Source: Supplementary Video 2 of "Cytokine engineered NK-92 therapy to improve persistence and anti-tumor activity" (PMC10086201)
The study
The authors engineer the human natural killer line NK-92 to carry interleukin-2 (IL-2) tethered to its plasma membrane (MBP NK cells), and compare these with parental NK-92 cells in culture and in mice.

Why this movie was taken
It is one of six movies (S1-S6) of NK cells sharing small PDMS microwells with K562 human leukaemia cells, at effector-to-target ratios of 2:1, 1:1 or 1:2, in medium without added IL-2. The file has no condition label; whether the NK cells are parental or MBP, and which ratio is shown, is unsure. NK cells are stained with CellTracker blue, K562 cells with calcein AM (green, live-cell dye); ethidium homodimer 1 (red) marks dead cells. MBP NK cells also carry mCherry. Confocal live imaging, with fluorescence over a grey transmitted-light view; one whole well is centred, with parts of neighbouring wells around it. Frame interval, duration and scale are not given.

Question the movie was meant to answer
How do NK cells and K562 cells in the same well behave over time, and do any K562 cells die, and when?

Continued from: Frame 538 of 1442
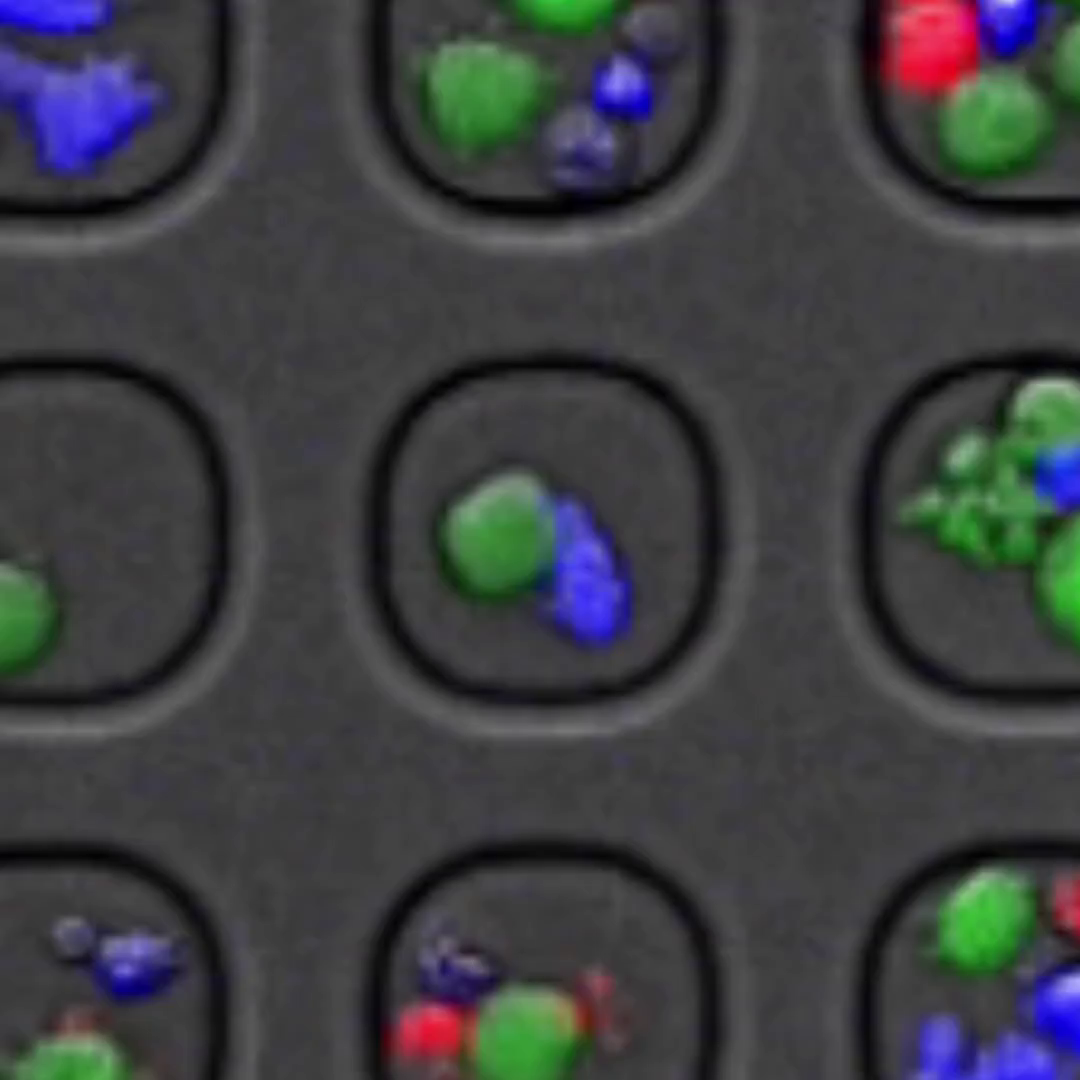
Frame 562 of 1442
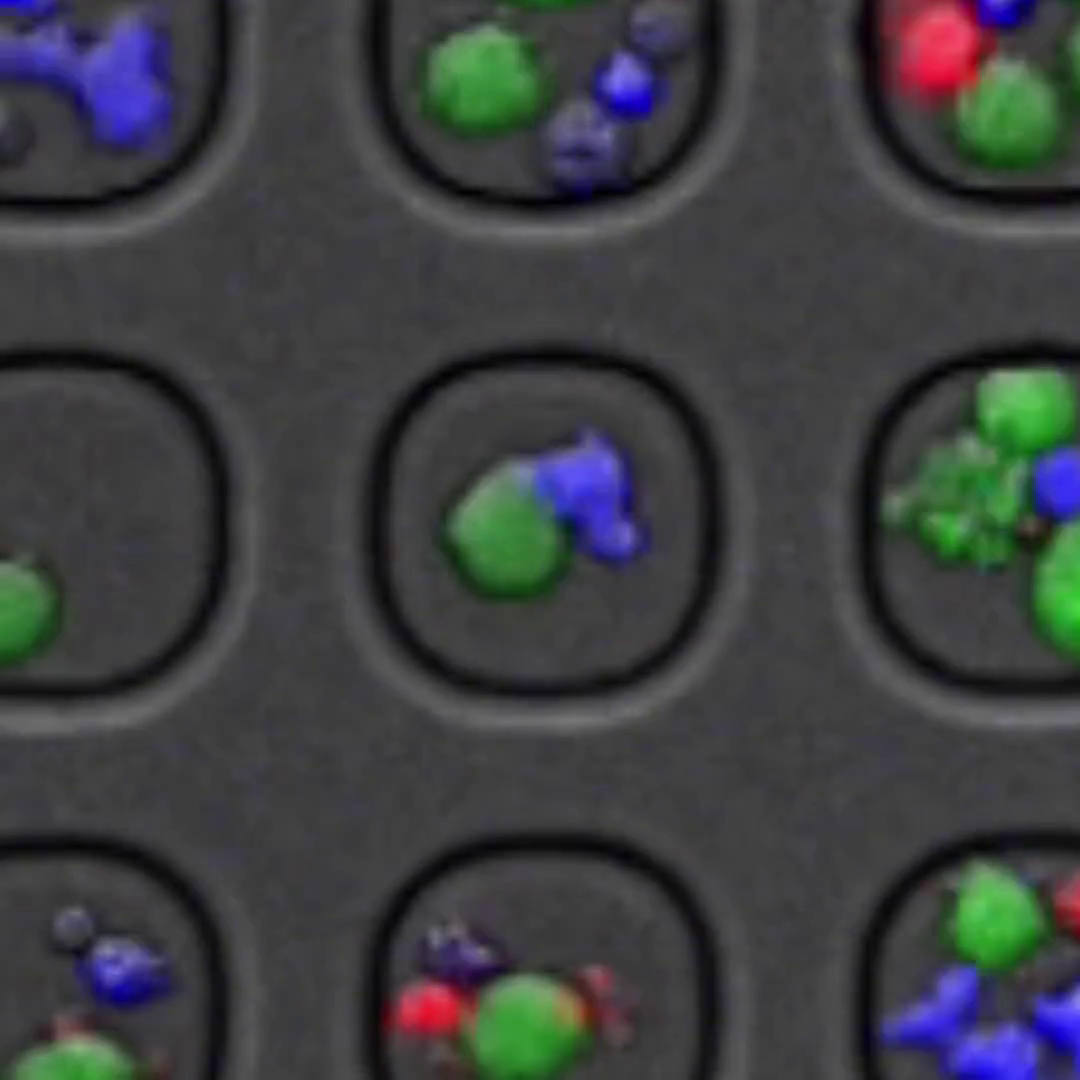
The NK-92 cell in the central well has moved round the K562 target again, bunching up at the opposite end of the flank from where its bulk lay before. It now has a short protrusion beyond the contact and a small knob trailing at the rear, as expected of a crawling cell whose front adheres while actomyosin draws up the back. The K562 cell bulges into a blunt point toward this new contact, where CellTracker overlaps its edge. That favours local pulling, or active protrusion, over a programmed shape change. Calcein stays in and ethidium out.

Next door, the fragmenting K562 cell has gathered into a tighter cluster of globules that still hold calcein. A faint reddish speck lies between it, the NK cell and a smooth K562 cell. It might be the first ethidium entry into a fragment, but is too small to separate from drifting debris. A smooth calcein-positive body now stands clear of the cluster, so it is more likely a separate, intact K562 cell than a lobe of the dying one.

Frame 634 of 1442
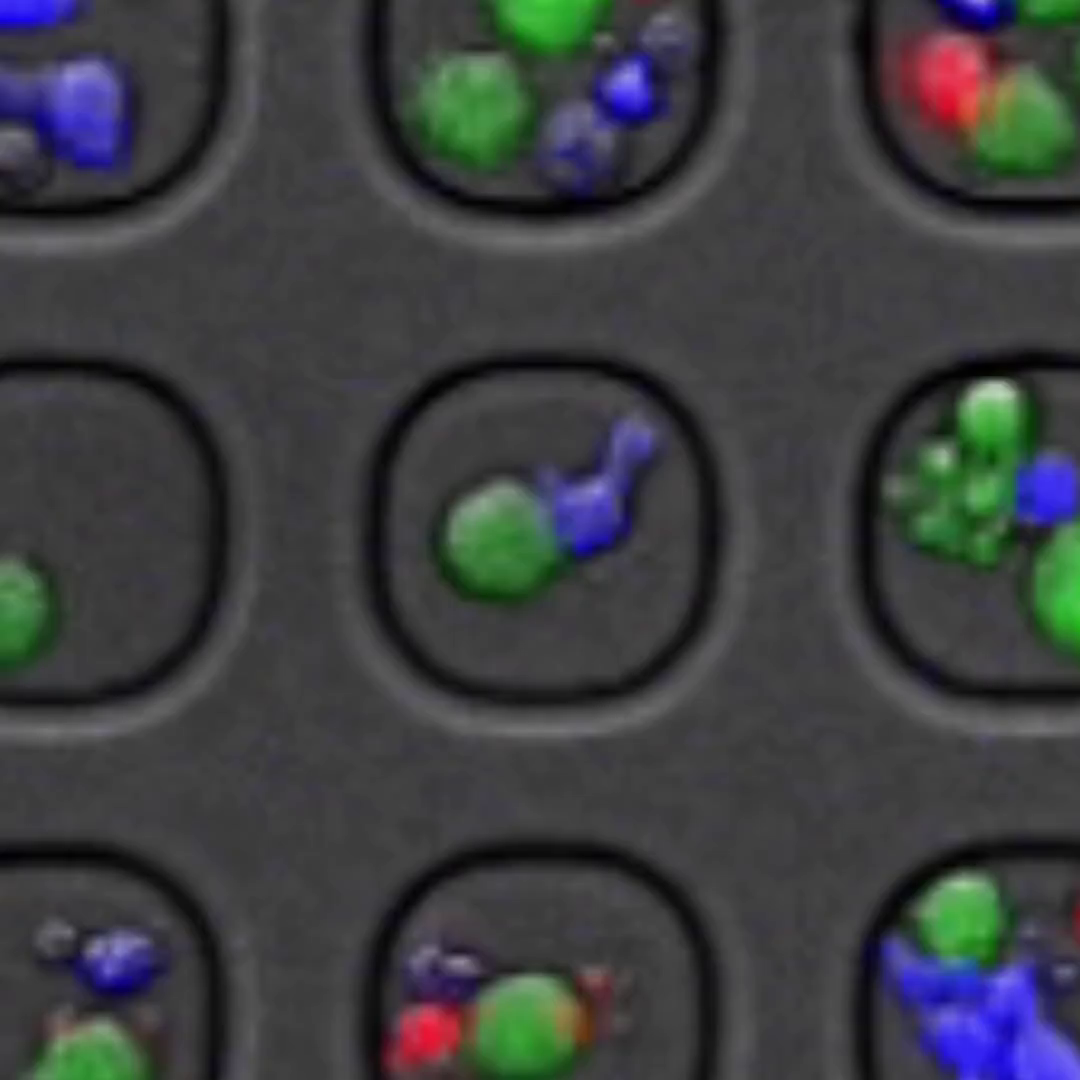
The NK-92 cell in the central well stays attached to its K562 target by a narrowing contact. It first forks across the target's edge, then gathers into a compact body with a long, knob-ended tail reaching away. An adherent front with a trailing uropod fits best, though the tail could be exploratory. The K562 cell loses its blunt point and rounds up, supporting local pulling; it keeps calcein and excludes ethidium.

Next door, the smooth calcein-positive body I judged a separate, intact K562 cell becomes lobed, merges with the fragmenting cluster, and ends as a smaller, narrower globule. It now looks more like a large lobe of the dying cell, or a second K562 cell starting to die. The reddish speck is gone, so it was probably debris rather than ethidium entry; the fragments still hold calcein.

In the crowded well, the NK cells bunch together and spread up to the K562 cell that had moved away, restoring contact. That target remains alive and smooth.

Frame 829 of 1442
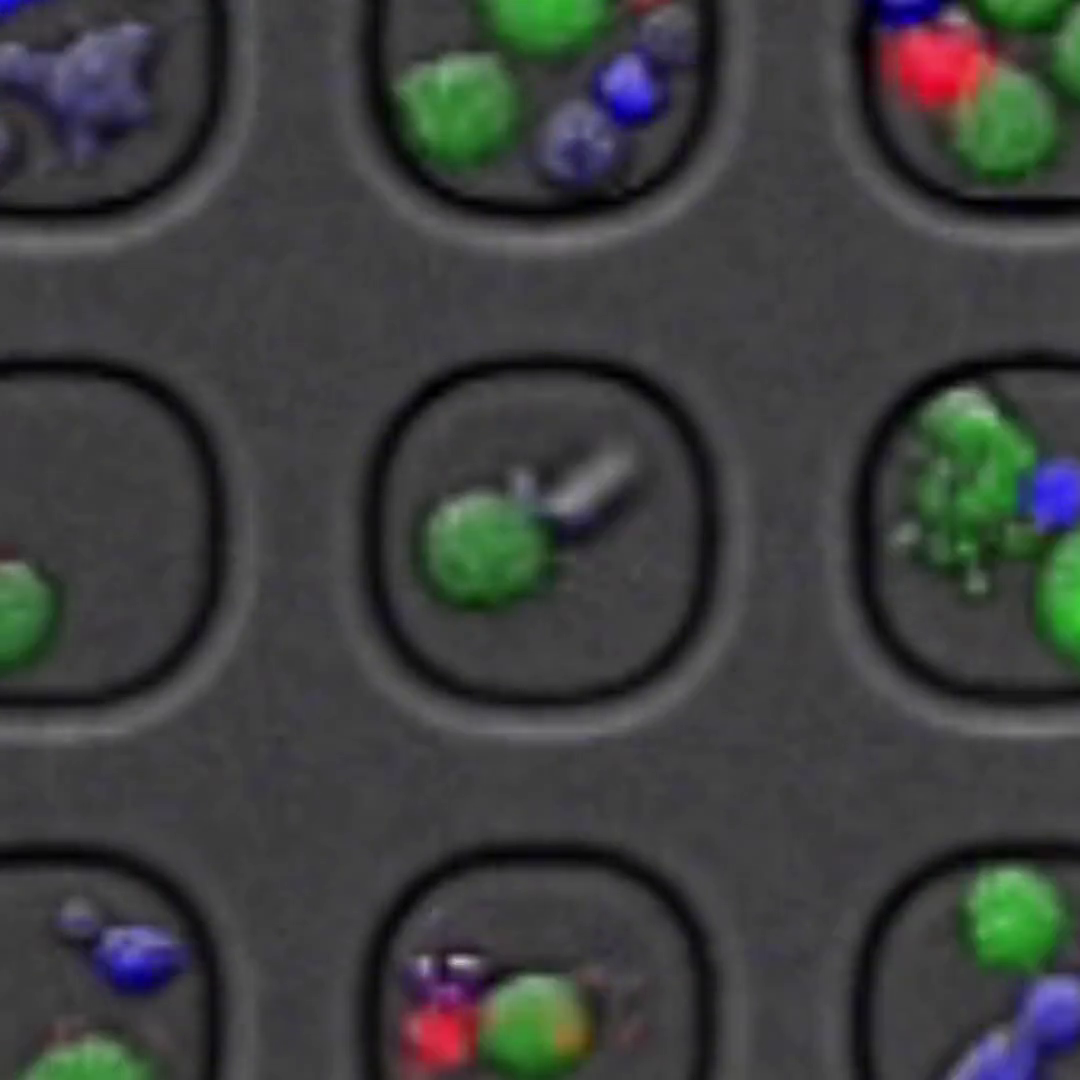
The NK-92 cell in the central well loses more than 90% of its displayed CellTracker signal yet keeps crawling. It spreads over the K562 target, perches on one end, stretches away in a forked shape and ends as a slender, almost unlabelled rod touching the target's edge. Continued reshaping without ethidium argues against NK death. A motile NK cell in another well fades over the same period, while the rounded NK cell next door barely dims, so dye loss from active cells, perhaps with bleaching, is likelier than anything special to this contact. The K562 cell becomes briefly oval, then round again, with calcein in and ethidium out.

Next door, the lobe I once called an intact K562 cell divides into rounded parts that join the granular cluster, supporting its involvement in apoptosis. The fragments keep calcein and ethidium remains absent.

In the well with a small corpse at either side of a live K562 cell, an immobile cluster of CellTracker-positive globules, present since the start, is taking up red signal. It looks like an NK cell that had already broken up, whose membranes are now failing and admitting ethidium. Some spread from the corpse beside it can't be excluded.

In the crowded well, an ethidium-positive body passes beside the live K562 cell, which leaves the NK cluster and is then approached again, unharmed.

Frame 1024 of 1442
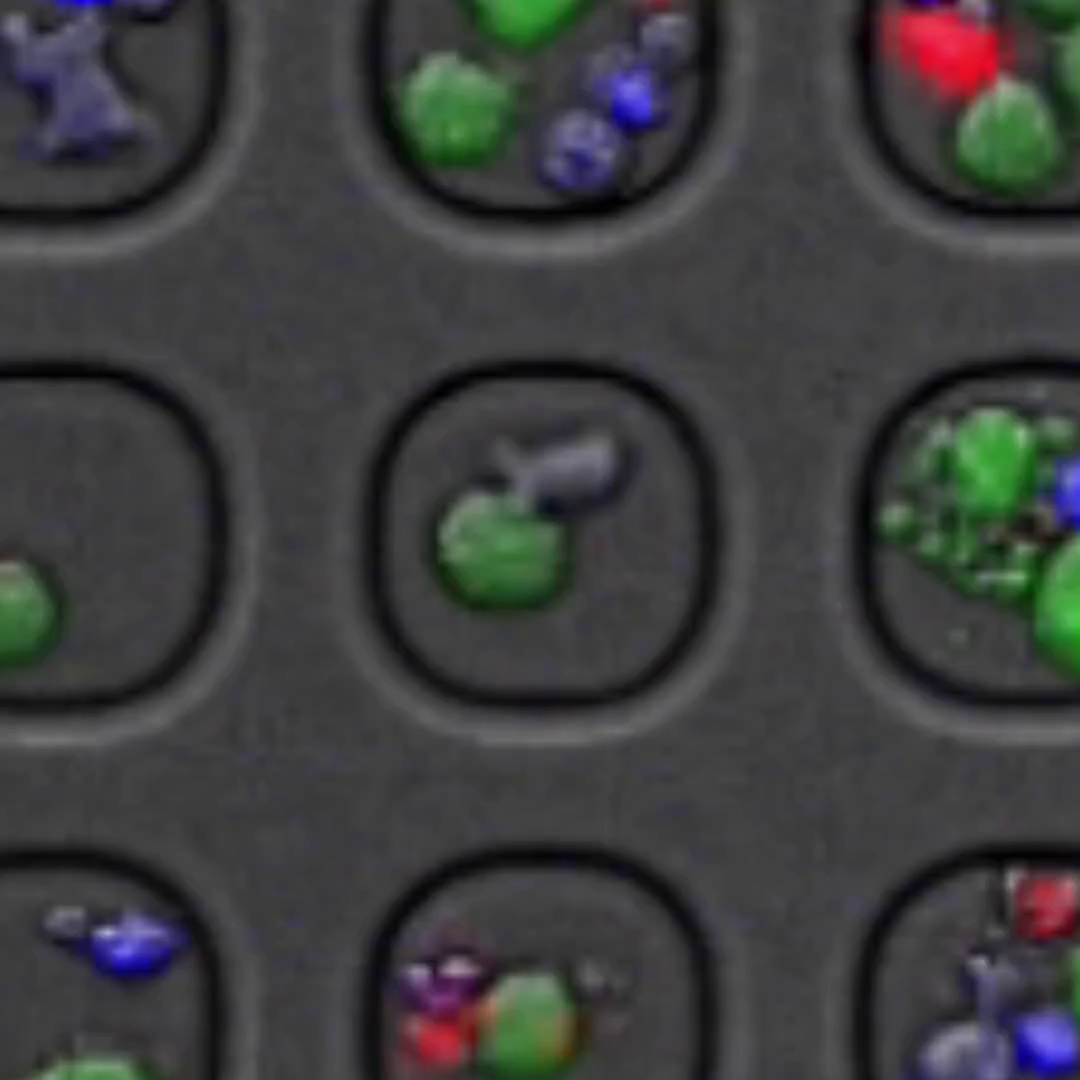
The NK-92 cell in the central well keeps extending and contracting around the K562 target, reaching from its side to its top and back, and ends as a thick body joined by a thin forked process. What is left of its CellTracker signal comes and goes with these shape and height changes, so thinning and focus shape the remnant, on top of a much larger earlier loss. The target stretches into an oval, then an angular shape, and rounds again, as expected under a shifting pull. It keeps calcein and excludes ethidium.

Next door, apoptotic material separates into one rounded lobe and a spreading field of small globules that still hold calcein. Faint reddish specks among them could be early ethidium entry or debris.

In the well with the globular NK remnant, the remnant holds its ethidium signal while keeping CellTracker, as expected of a dead cell whose membrane has failed. The K562 cell beside it carries a reddish patch along one edge, but keeps calcein, so overlying dead material is likelier than ethidium entry.

In the crowded well, an ethidium-positive body returns to view near the wall, mottled and dim, then brighter. The corpse already known there has looked mottled before, so its refocusing explains this better than a newly dying NK cell. The live K562 cell has shifted away.

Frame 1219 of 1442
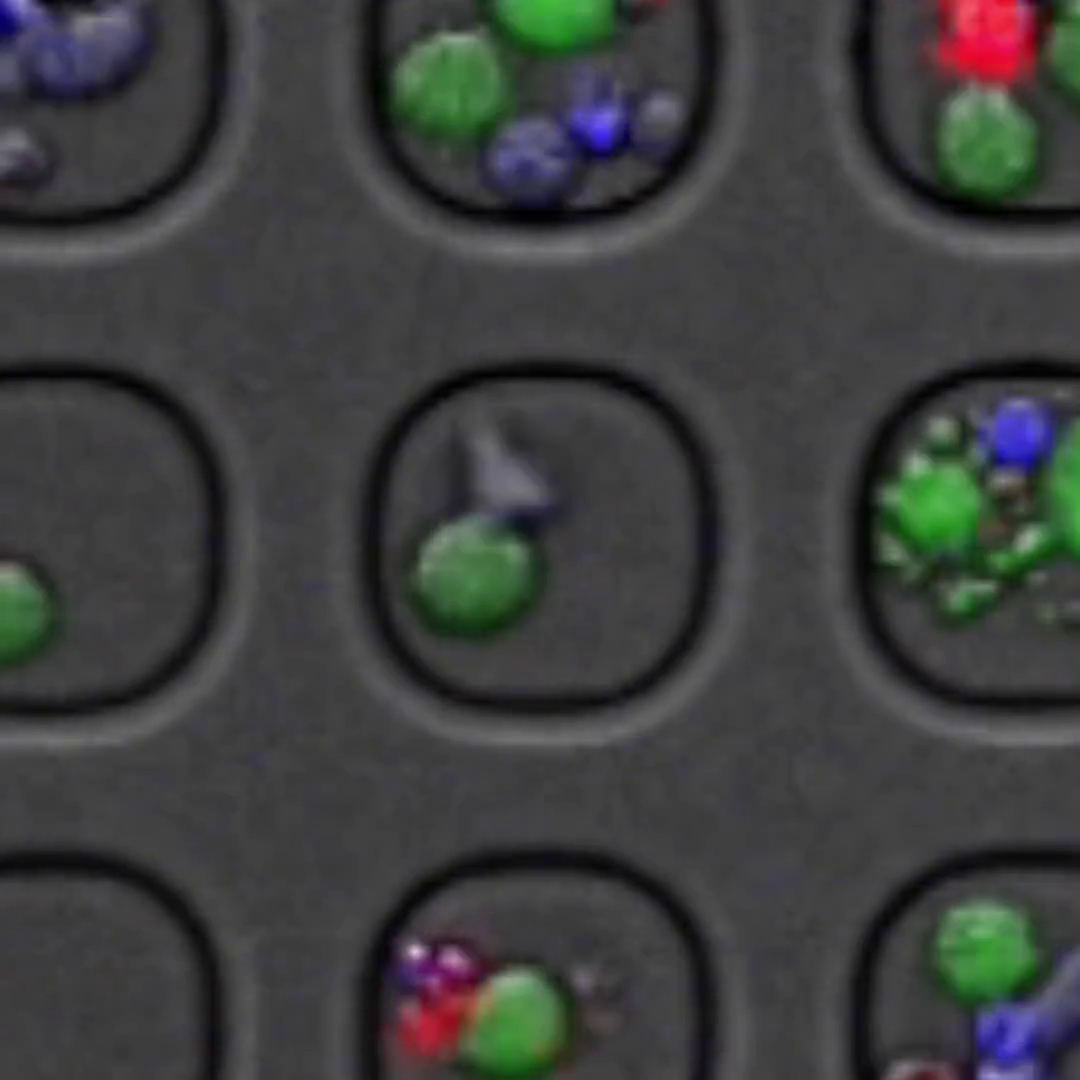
The NK-92 cell in the central well is reducing its hold on the K562 target to a small foothold while staying motile. It first stretches into a long arm pointing away, contracts to a small bright knob perched on the target, then flattens into a wedge with its tip pointing away. The knob is probably the cell reared up out of the focal plane. Contact narrows without clear detachment. The K562 cell becomes oval, then round, with calcein in and ethidium out, so prolonged contact has still not visibly killed it.

Next door, the NK cell shifts together with the dying target and the intact partner, as if the group were joined, and then stays rounded and nearly still. Some fragments gather into larger calcein-positive clumps around the rounded lobe, so many membranes remain sealed. A tiny reddish spot recurs among them, which makes local ethidium entry more plausible than before, though debris remains possible.

The globular NK remnant beside the corpses takes up still more ethidium, which supports advanced NK death; mCherry would not appear gradually. The K562 cell beside it loses most of its reddish edge patch and keeps calcein, so it was not dying.

In another well, an NK body and a live K562 cell vanish together as out-of-focus cells pass over, so they were probably carried off rather than killed.

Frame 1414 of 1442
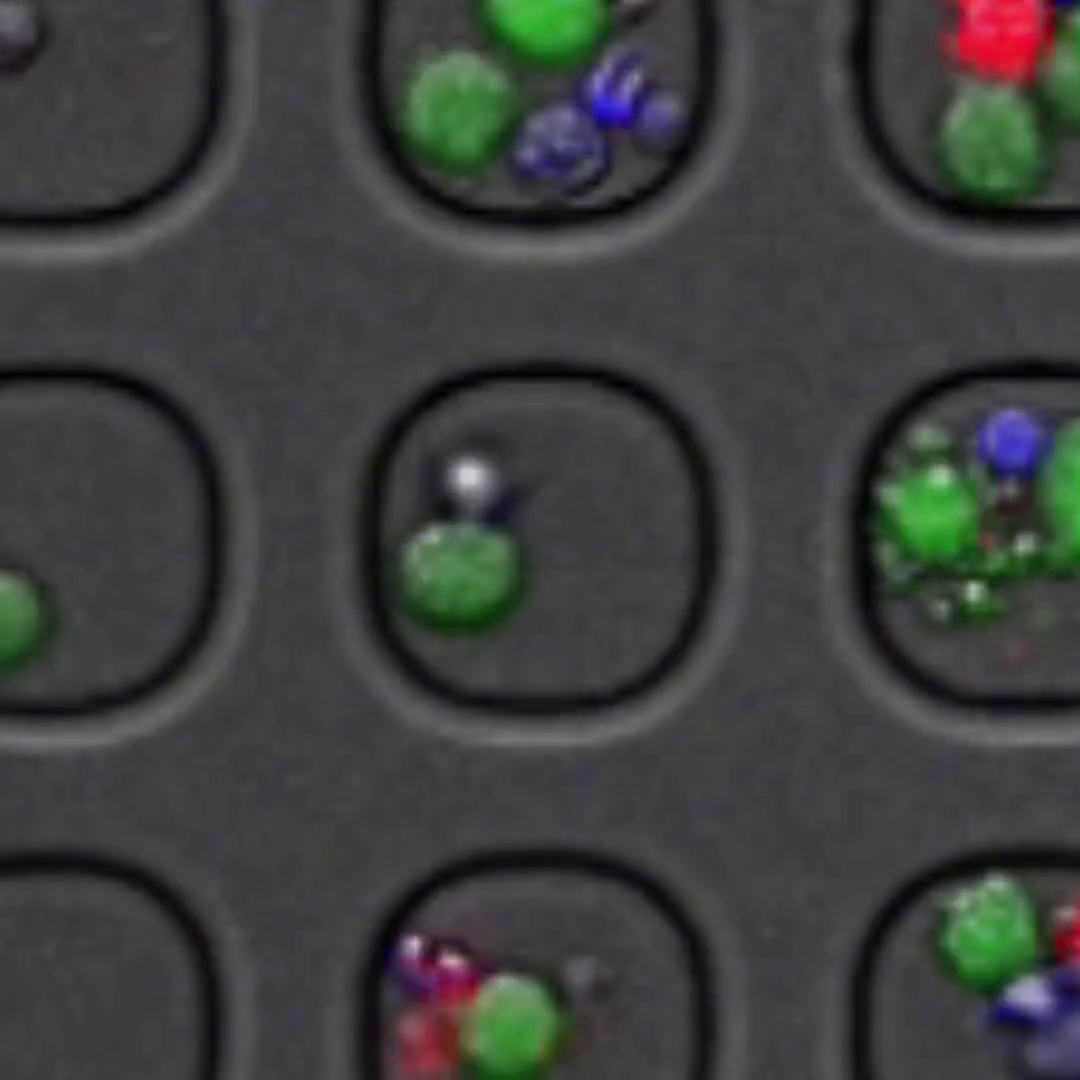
The NK-92 cell in the central well now holds the K562 target by a thin tether while its body explores the space around it. It rounds up, narrows to a knob on a stalk, then forks, lengthens into a bar and spreads raggedly before ending as a knob close to the target. Such reversible shape change fits a living, actin-driven cell anchored by a uropod-like tail or adhesive stalk; the knob's return supports rearing out of focus. The K562 cell shifts toward the wall, slightly flattened at the contact, with calcein in and ethidium out, so it remains unkilled.

Next door, the apoptotic fragments and the main lobe keep about the same calcein signal, so most of their membranes still hold. Reddish spots among them become more extensive, strengthening but not proving ethidium entry into a few fragments. The globular NK remnant in its own well shifts away from the adjoining corpse yet keeps its red signal, so the ethidium belongs to the remnant itself.

In the crowded well, the K562 cell ends with a knobbly surface near an ethidium-positive body. This could be early blebbing, but it may still smooth out.

